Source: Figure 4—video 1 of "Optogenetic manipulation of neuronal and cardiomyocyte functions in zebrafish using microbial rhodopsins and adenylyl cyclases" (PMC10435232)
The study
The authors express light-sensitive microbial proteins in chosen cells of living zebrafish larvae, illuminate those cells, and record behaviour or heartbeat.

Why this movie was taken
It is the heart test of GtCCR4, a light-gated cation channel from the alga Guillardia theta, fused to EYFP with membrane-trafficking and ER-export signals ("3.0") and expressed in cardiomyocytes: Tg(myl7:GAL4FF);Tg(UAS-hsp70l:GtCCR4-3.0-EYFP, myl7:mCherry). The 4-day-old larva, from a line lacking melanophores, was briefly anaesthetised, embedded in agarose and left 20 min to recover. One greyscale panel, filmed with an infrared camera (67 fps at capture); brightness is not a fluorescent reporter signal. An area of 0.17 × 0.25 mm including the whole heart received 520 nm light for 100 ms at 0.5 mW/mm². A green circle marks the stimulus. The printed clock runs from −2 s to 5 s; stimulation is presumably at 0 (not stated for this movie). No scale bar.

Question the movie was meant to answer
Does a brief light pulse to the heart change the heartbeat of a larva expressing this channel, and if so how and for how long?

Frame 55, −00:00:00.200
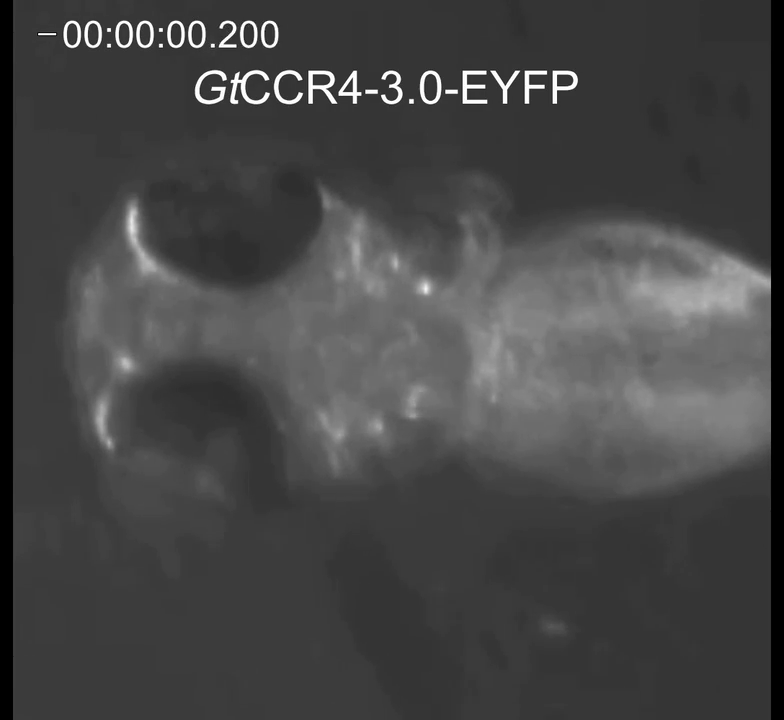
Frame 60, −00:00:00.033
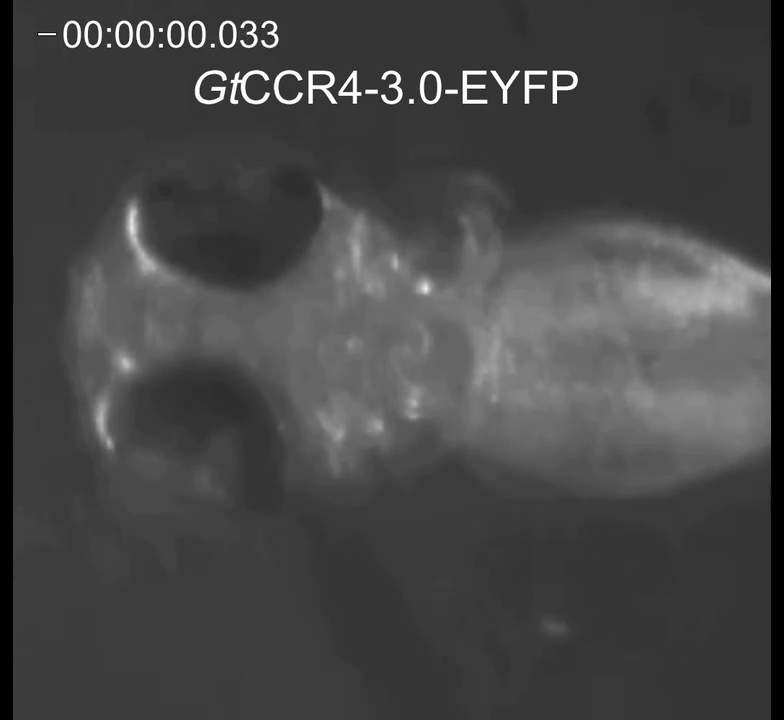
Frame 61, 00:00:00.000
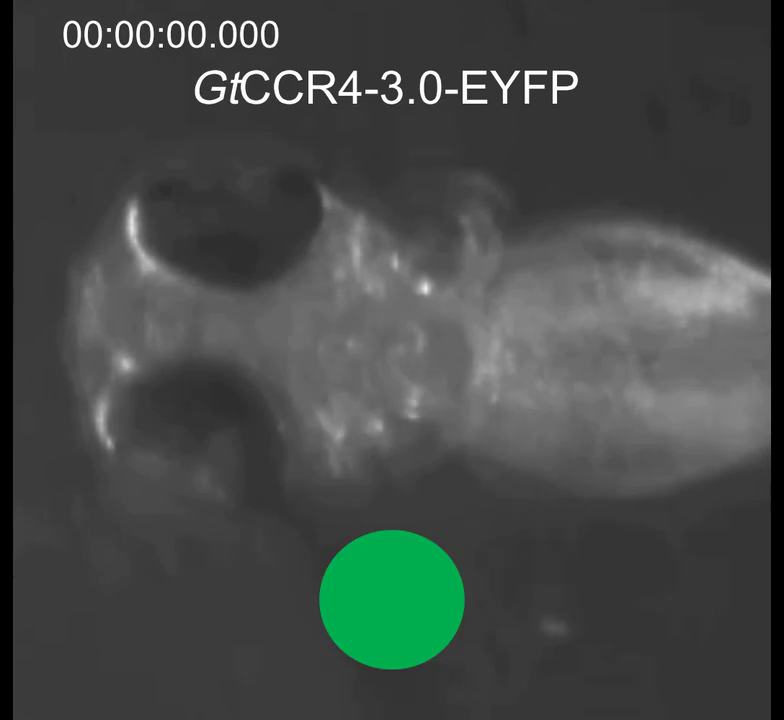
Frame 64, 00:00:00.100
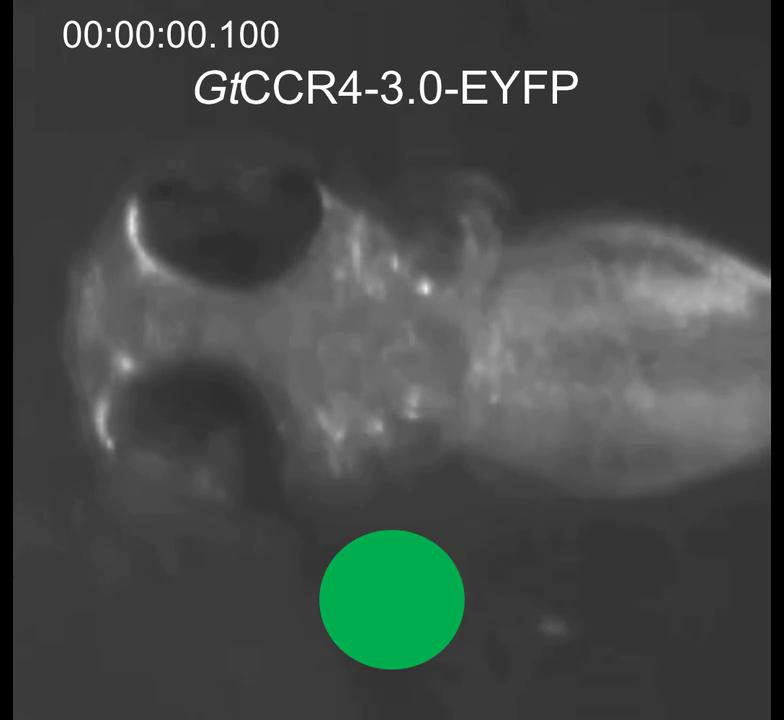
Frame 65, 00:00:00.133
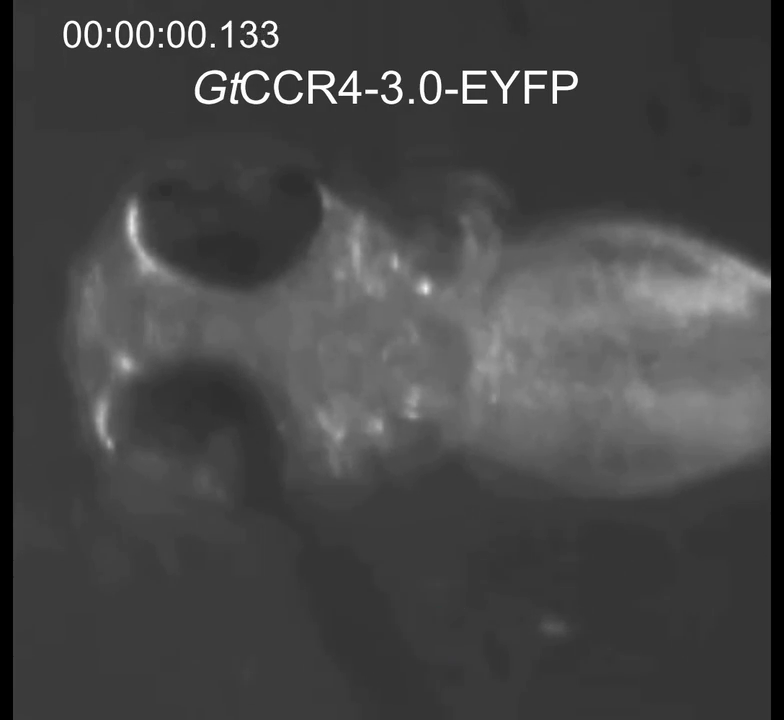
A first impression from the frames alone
The pulse is followed at once by an outsized headward pull at the inflow end: the heart seems to be excited before it pauses. Seen: by 0.033 s, the first frame after the mark appears, the front of the yolk jerks headward about four times as far as at ordinary beats. It holds at 0.067 s and is partly back by 0.1 s. This is about 0.1 s before the next beat was due, and the eyes, flanking bright spots and rest of the yolk stay still. Established: a light-gated cation channel depolarises muscle and can trigger an action potential. Inference: near-synchronous firing of atrial or inflow muscle gives a stronger twitch than a beat spreading from the pacemaker. The heart response would then be an extra beat followed by a pause, not simple arrest, and a score that counts only stopped beating would miss the first phase.

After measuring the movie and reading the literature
Heart's inflow end tugs hard before it pauses
In one filmed fish larva, a 0.1-second flash on a heart carrying a light-gated channel is followed within one video frame by a headward tug at the inflow end, larger than at any other beat in the film, and then by one missed beat.

What is missing comes first. There is no film of a channel-free sibling's heart, only one pulse per channel, no voltage or chamber-resolved calcium, and no independent proof that the drawn mark is light onset. Cause therefore cannot be shown here.

The tug itself is real. In the first frame after the mark, the front of the yolk beside the venous inflow moves headward and stays there for three frames, reaching -2.7 px; no other frame passes -1.4 px. That is twice the largest other excursion and up to 3.7 times the average trough. Eyes, flanking spots and reference tissue do not jump. Brightness in the window is unchanged while the edge moves, so it is not stimulus light.

Ordinary beats show a small tug at the same place, 0-0.06 s before the ventricular-arc peak in 6 of 7 beats. That suggests atrial contraction. The evoked tug starts about 0.04-0.08 s ahead of schedule and its trough is only 0.01-0.06 s ahead, less than the reader thought. It could be a due beat brought forward and enlarged. The next ventricular peak follows the last by 0.64 s against a 0.29 s period, so one beat is lost.

Of five other heart movies, one repeats it clearly, ChrimsonR. CoChR is ambiguous, being barely beyond its natural range and on time. KnChR shows nothing, although the paper ranks it strong; its heart was already faltering. CrChR2 moves tailward during the light, which met a beat. The anion channel GtACR1 shows nothing, but just after a natural tug. So the count is 2 of 5 cation channels, and no wider claim is made.

I think an evoked inflow contraction is the most likely reading, about 60%. Near-synchronous firing as the reason for its size is untested.

The paper scores arrest from one whole-heart luminosity trace and shows only a gap, with a latency of 163 ms. It does report KnChR-induced contraction under continuous light and discusses depolarisation block. The companion paper reports that ChrimsonR shrinks the heart. The nearest outside result is Kopton 2018: pulses trigger contractions in zebrafish, and sustained light causes a brief twitch in a rabbit cell, then silence. What is left is a new instance: an outsized inflow tug opening the pause after a 100 ms pulse. Chamber-resolved traces over all trials, with siblings, would decide it.

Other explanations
1. The atrial beat that was due, advanced slightly and enlarged (for example because the ventricle was changed by the light): about 18%. For: trough only 0.01-0.06 s early; CoChR on time. Against: at least 2x any other excursion in GtCCR4 and ChrimsonR.
2. Startle, jaw or body twitch to visible light: about 8%. Against: eyes, flanking spots and reference window still. No channel-free movie, so not excluded.
3. Passive recoil from a change in the ventricle without atrial firing: about 8%. Against: onset in one frame, but nothing excludes it.
4. Codec or frame-rate conversion: about 3%. For: frames 62-63 nearly identical. Against: local, off the refresh frames, same frame in a second file.
5. Light leak or EYFP glow: about 3%. For: duration resembles 100 ms. Against: mean brightness unchanged, edge displaced; no such band in GtACR1-EYFP at 520 nm.

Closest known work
Nearest: PMC6304430 (Kopton 2018, opened). Same: short light pulses evoke action potentials in zebrafish hearts and ventricular contractions in larvae; sustained light arrests by depolarisation; at its onset a rabbit cell gives 'a short and low-amplitude contraction' and stops. Differs: GtACR1, ventricle, no inflow tug. 
PMC8733579 (review, opened): ChR2 pulses at the sinoatrial ring set heart rate at 4 dpf (Arrenberg 2010, not opened itself).
PMC10435233 (companion, opened): ChrimsonR light for 5 s shrinks the heart, GtACR1 enlarges it; no evoked beat in the passages read.
PMC10730631 (opened): pulses pace, prolonged light blocks engineered tissue.
PMC10435232 (source, opened): KnChR contraction under continuous light.
Left as new: only that a 100 ms GtCCR4 or ChrimsonR pulse in a larva is followed by an outsized inflow-end tug before the scored pause.

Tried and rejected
Light leak, whole-body jerk, codec refresh: rejected. Window-choice bias (grid): the yolk front wins in GtCCR4 and ChrimsonR; in CoChR the minimum is head-side of it and weaker. 'All cation channels do it': rejected (2 of 5 clear, 1 ambiguous, 2 negative). CoChR as a repeat: withdrawn on rechecking phase. 'About 0.1 s early': reduced to 0.04-0.08 s at onset and 0.01-0.06 s at trough. GtACR1 as clean negative control: weak, its pulse fell just after a natural tug. Sustained contraction throughout the pause: not supported at the inflow end, which sits about +1 px tailward at 0.3-0.5 s; a tailward shift also occurs in GtACR1 and the other movies. The earlier idea that arrest latency is overestimated was never tested and is dropped. ChrimsonR ordinary beats are small at this site: only 3 pre-pulse troughs were detected.

